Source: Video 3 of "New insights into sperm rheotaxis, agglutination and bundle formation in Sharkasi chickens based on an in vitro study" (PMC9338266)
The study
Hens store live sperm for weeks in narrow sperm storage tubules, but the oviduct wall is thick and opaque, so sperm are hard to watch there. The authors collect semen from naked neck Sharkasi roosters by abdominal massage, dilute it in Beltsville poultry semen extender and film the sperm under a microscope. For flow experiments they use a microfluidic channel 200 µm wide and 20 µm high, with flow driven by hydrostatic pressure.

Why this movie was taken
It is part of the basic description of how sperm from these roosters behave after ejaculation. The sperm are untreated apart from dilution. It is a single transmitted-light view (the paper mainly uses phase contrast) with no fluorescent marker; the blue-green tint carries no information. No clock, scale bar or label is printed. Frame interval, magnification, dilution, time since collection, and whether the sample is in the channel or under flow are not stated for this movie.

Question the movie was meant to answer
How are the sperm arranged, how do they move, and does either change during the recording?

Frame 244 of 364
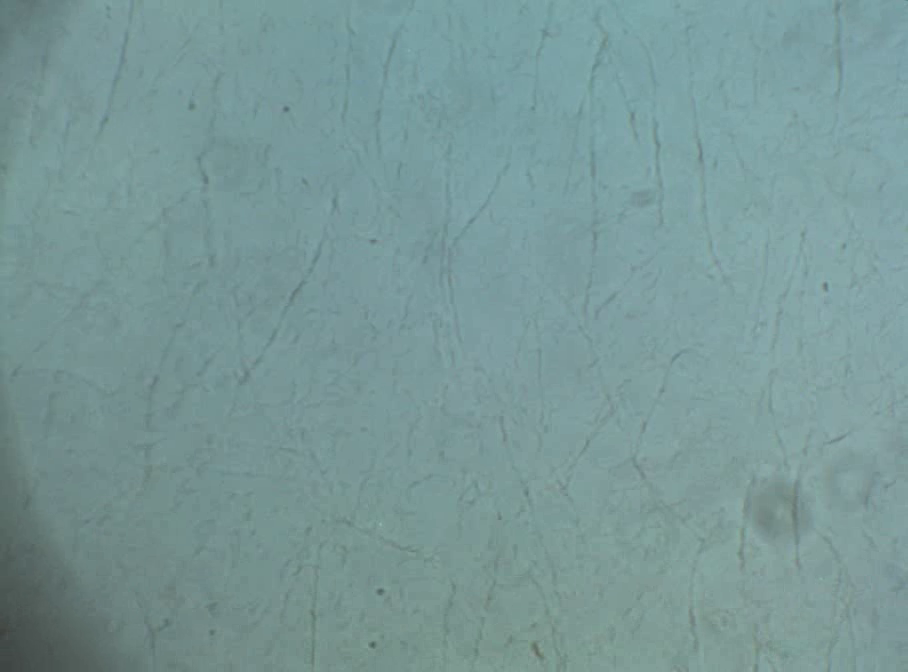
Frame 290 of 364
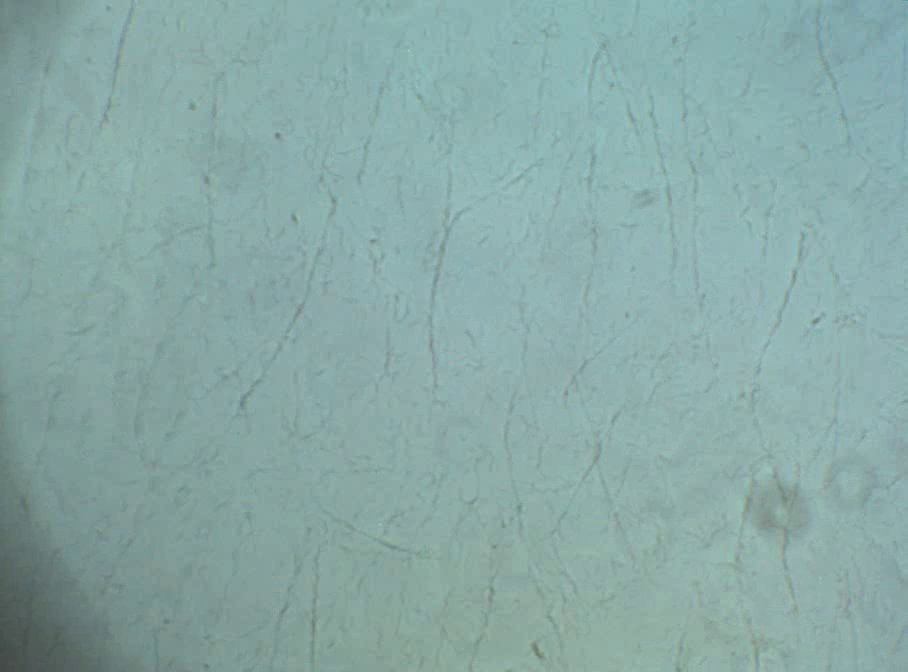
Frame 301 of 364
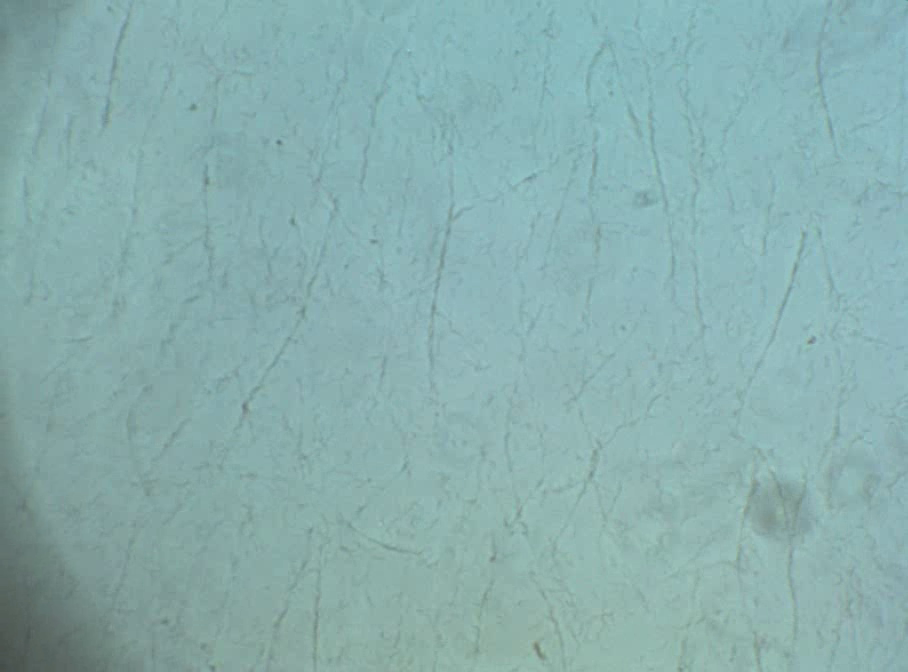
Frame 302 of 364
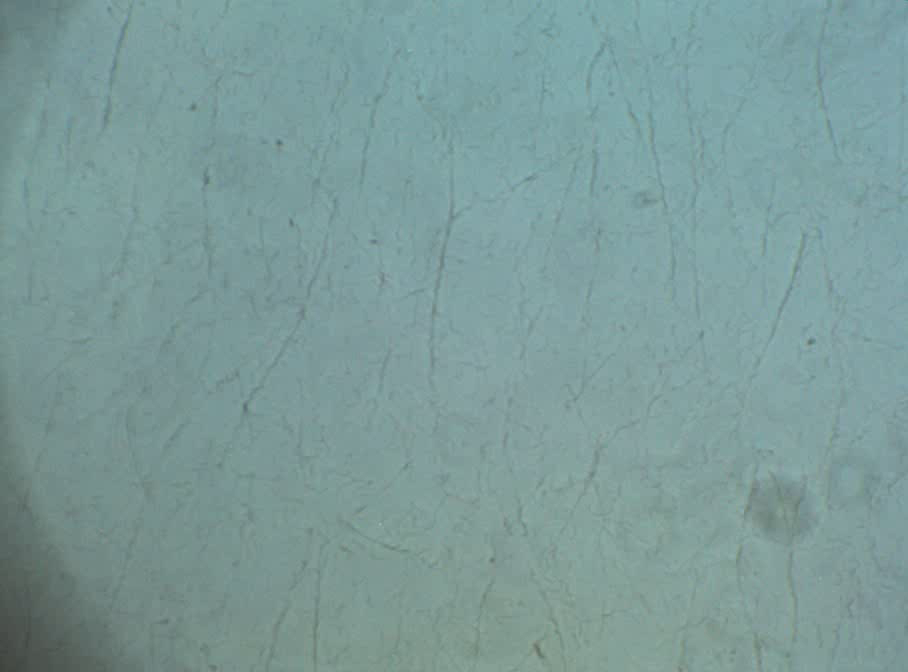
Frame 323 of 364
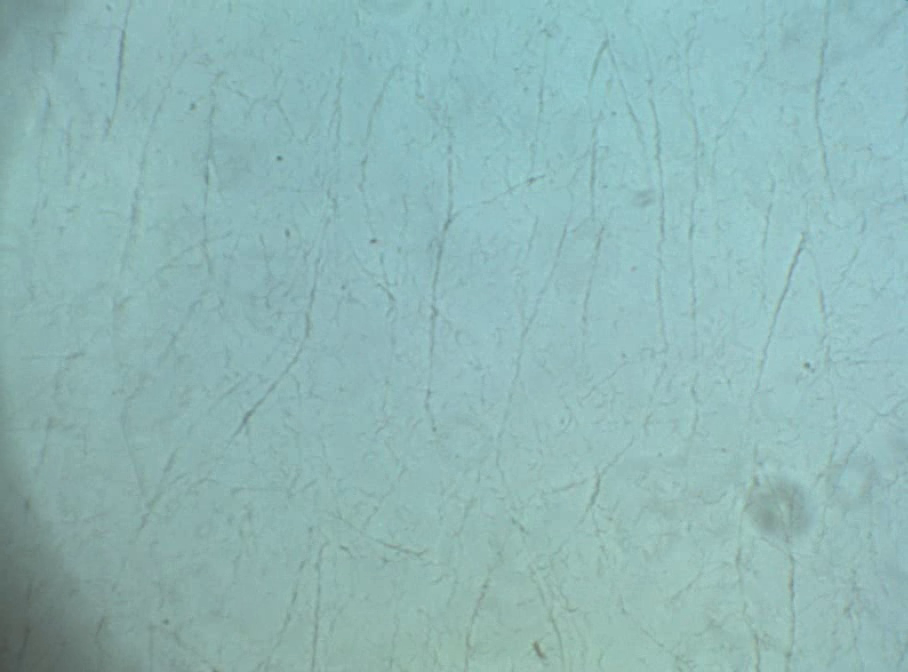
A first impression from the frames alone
Bare fixed specks become tether points for sperm strands one after another. Seen: three specks keep their places while free particles drift past. The middle speck lies beside the long bundle early on, and from about frame 218 it is the upper end of the oblique bundle. The speck to its right stays bare until about frame 249. It gathers a small tuft around frames 260-290 and carries a thin strand trailing downstream by frames 331-364. The upper-left speck ends a strand at frame 1, loses it, and has one running through it again from about frame 244. Inference: sperm or sticky bundle material is caught on small surface defects and seeds or re-anchors strands. The notes treat anchors as isolated cases; repeated capture would let surface heterogeneity set where bundles form. Chance overlap in projection is the main alternative.

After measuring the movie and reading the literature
Drifting sperm strand snags on a fixed speck
At one of three named specks a drifting rope of rooster sperm arrives and then stays hinged, which fits the paper's own statement that sperm bundles stick to debris, but this recording does not show that specks in general decide where strands form.

Rooster sperm of this breed gather into thread-like bundles. The first reader proposed that three fixed specks catch such strands one after another and so help to set where bundles form. Two tests that would settle contact, a focus stack and flow reversal, cannot be run on this file. The field-wide test went against the wider claim: at 21 fixed specks, strand starts are no more frequent than at random points (0.144 against 0.132 of frames, p=0.24). Any strand arm is slightly more frequent (0.448 against 0.382, p=0.058; 0.369 nearby, p=0.017), with a set biased upward by near-static strands.

Arrival followed by a hinge is seen at 1 of 3 named specks. At the middle speck the long bundle lies 30-40 pixels to the left, sweeps right and arrives at about frames 160-168, earlier than the 218 reported. In frames 166-222 its sideways wander grows from 2.6 pixels close to the speck to 5.8 pixels further downstream, and line fits put the pivot within 4 pixels of the speck. The interval on that pivot is wide, however, and hinge-like nodes also appear in 52 of 844 strand-bearing windows away from any speck. The stop on arrival is what favours a snag. A faint thread was already there by frames 41-80.

At the right speck the tuft does not gather. It arrives from upstream and passes at about 1.2 pixels per frame without pausing, leaving a thin thread between itself and the speck. At the upper left, the strand at frame 1 slides by; a strand runs through from about frame 240, and I cannot separate capture from overlap.

The specks may differ in kind. Many fixed dots in Videos 1, 4 and 5 are dust in the optics. The middle and right specks have no counterpart at the same pixels in Video 6, which argues against permanent dust if the camera was shared. Whether a speck is debris or a stuck sperm, and whether it is sticky or just in the way, is untested. None of five other movies shows a clear arrival; Video 6 has a fan of sperm beside a fixed speck throughout.

The source paper already states that bundles stick to 'stationary particles such as debris in their path' and then catch more sperm. Its Figures 1-4, opened, track no single event. A later paper repeats the statement, and bacterial streamers on pillars are a physical parallel. What is added is the timing and pivot of one event, an ordinary illustration of a stated result.

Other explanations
1) Chance overlap in projection, or a hinge held by something else nearby. For: hinge-like nodes without specks, 52 of 844; only weak enrichment of strands at specks; the frame 1 strand at the upper left slides off with no hinge. Against: the middle bundle stops on reaching the speck. Likelihood about 0.2 middle, 0.5 right, 0.6 upper left.
2) Dust in the optics. For: true of many dots in Videos 1, 4, 5; the stage does not move, so it cannot be tested by drift; something dark lies at the upper-left speck's pixels in Video 6. Against: middle and right specks have no counterpart there, and the 21+ specks as a set are no darker than shifted copies, p=0.19. About 0.05 middle, 0.1 right, 0.25 upper left (overlaps with rival 1).
3) The speck is a stuck sperm head or clump and the strand joins sperm to sperm. Neither shown nor excluded; the early thread on the middle speck fits. About 0.35, compatible with a snag.
4) The right tuft is a free cluster passing by. For: no pause. About 0.7 for the tuft; the thread left behind is not explained by this alone.

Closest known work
PMC9338266 (source; opened): nearest. Same breed and same phenomenon, bundles sticking to debris or any stationary object and catching further sperm; differs only in not following single events. PMC9640612 (opened, passages): same group, restates that bundles 'have a high ability to stick to any stationary object around them' and stick to channel walls; no speck tracking in the passages read. PMC4538384 (opened, passages): bacterial flocs adhere to micropillars and are drawn into streamers; same physical pattern, other organism. PMC4354980 (not opened, listing only): transient attachments of single mouse sperm. Left as new: the timing and pivot of one event at the middle speck.

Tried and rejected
Tuft gathering at the right speck: rejected, it passes without pausing. Strand ending at the upper-left speck at frame 1: rejected. Specks as a class starting strands: not supported. Hinge as proof by itself: weakened, since speck-free points give nodes too. Permanent camera dust shared with Video 6: no match for the middle and right specks, ambiguous for the upper left, where the match lies near the channel wall. Traces after frame 225 and upstream at -30 and -45 px: unreliable. First ridge script failed on a library argument and was rewritten. A search on aggregates and debris gave nothing nearer.

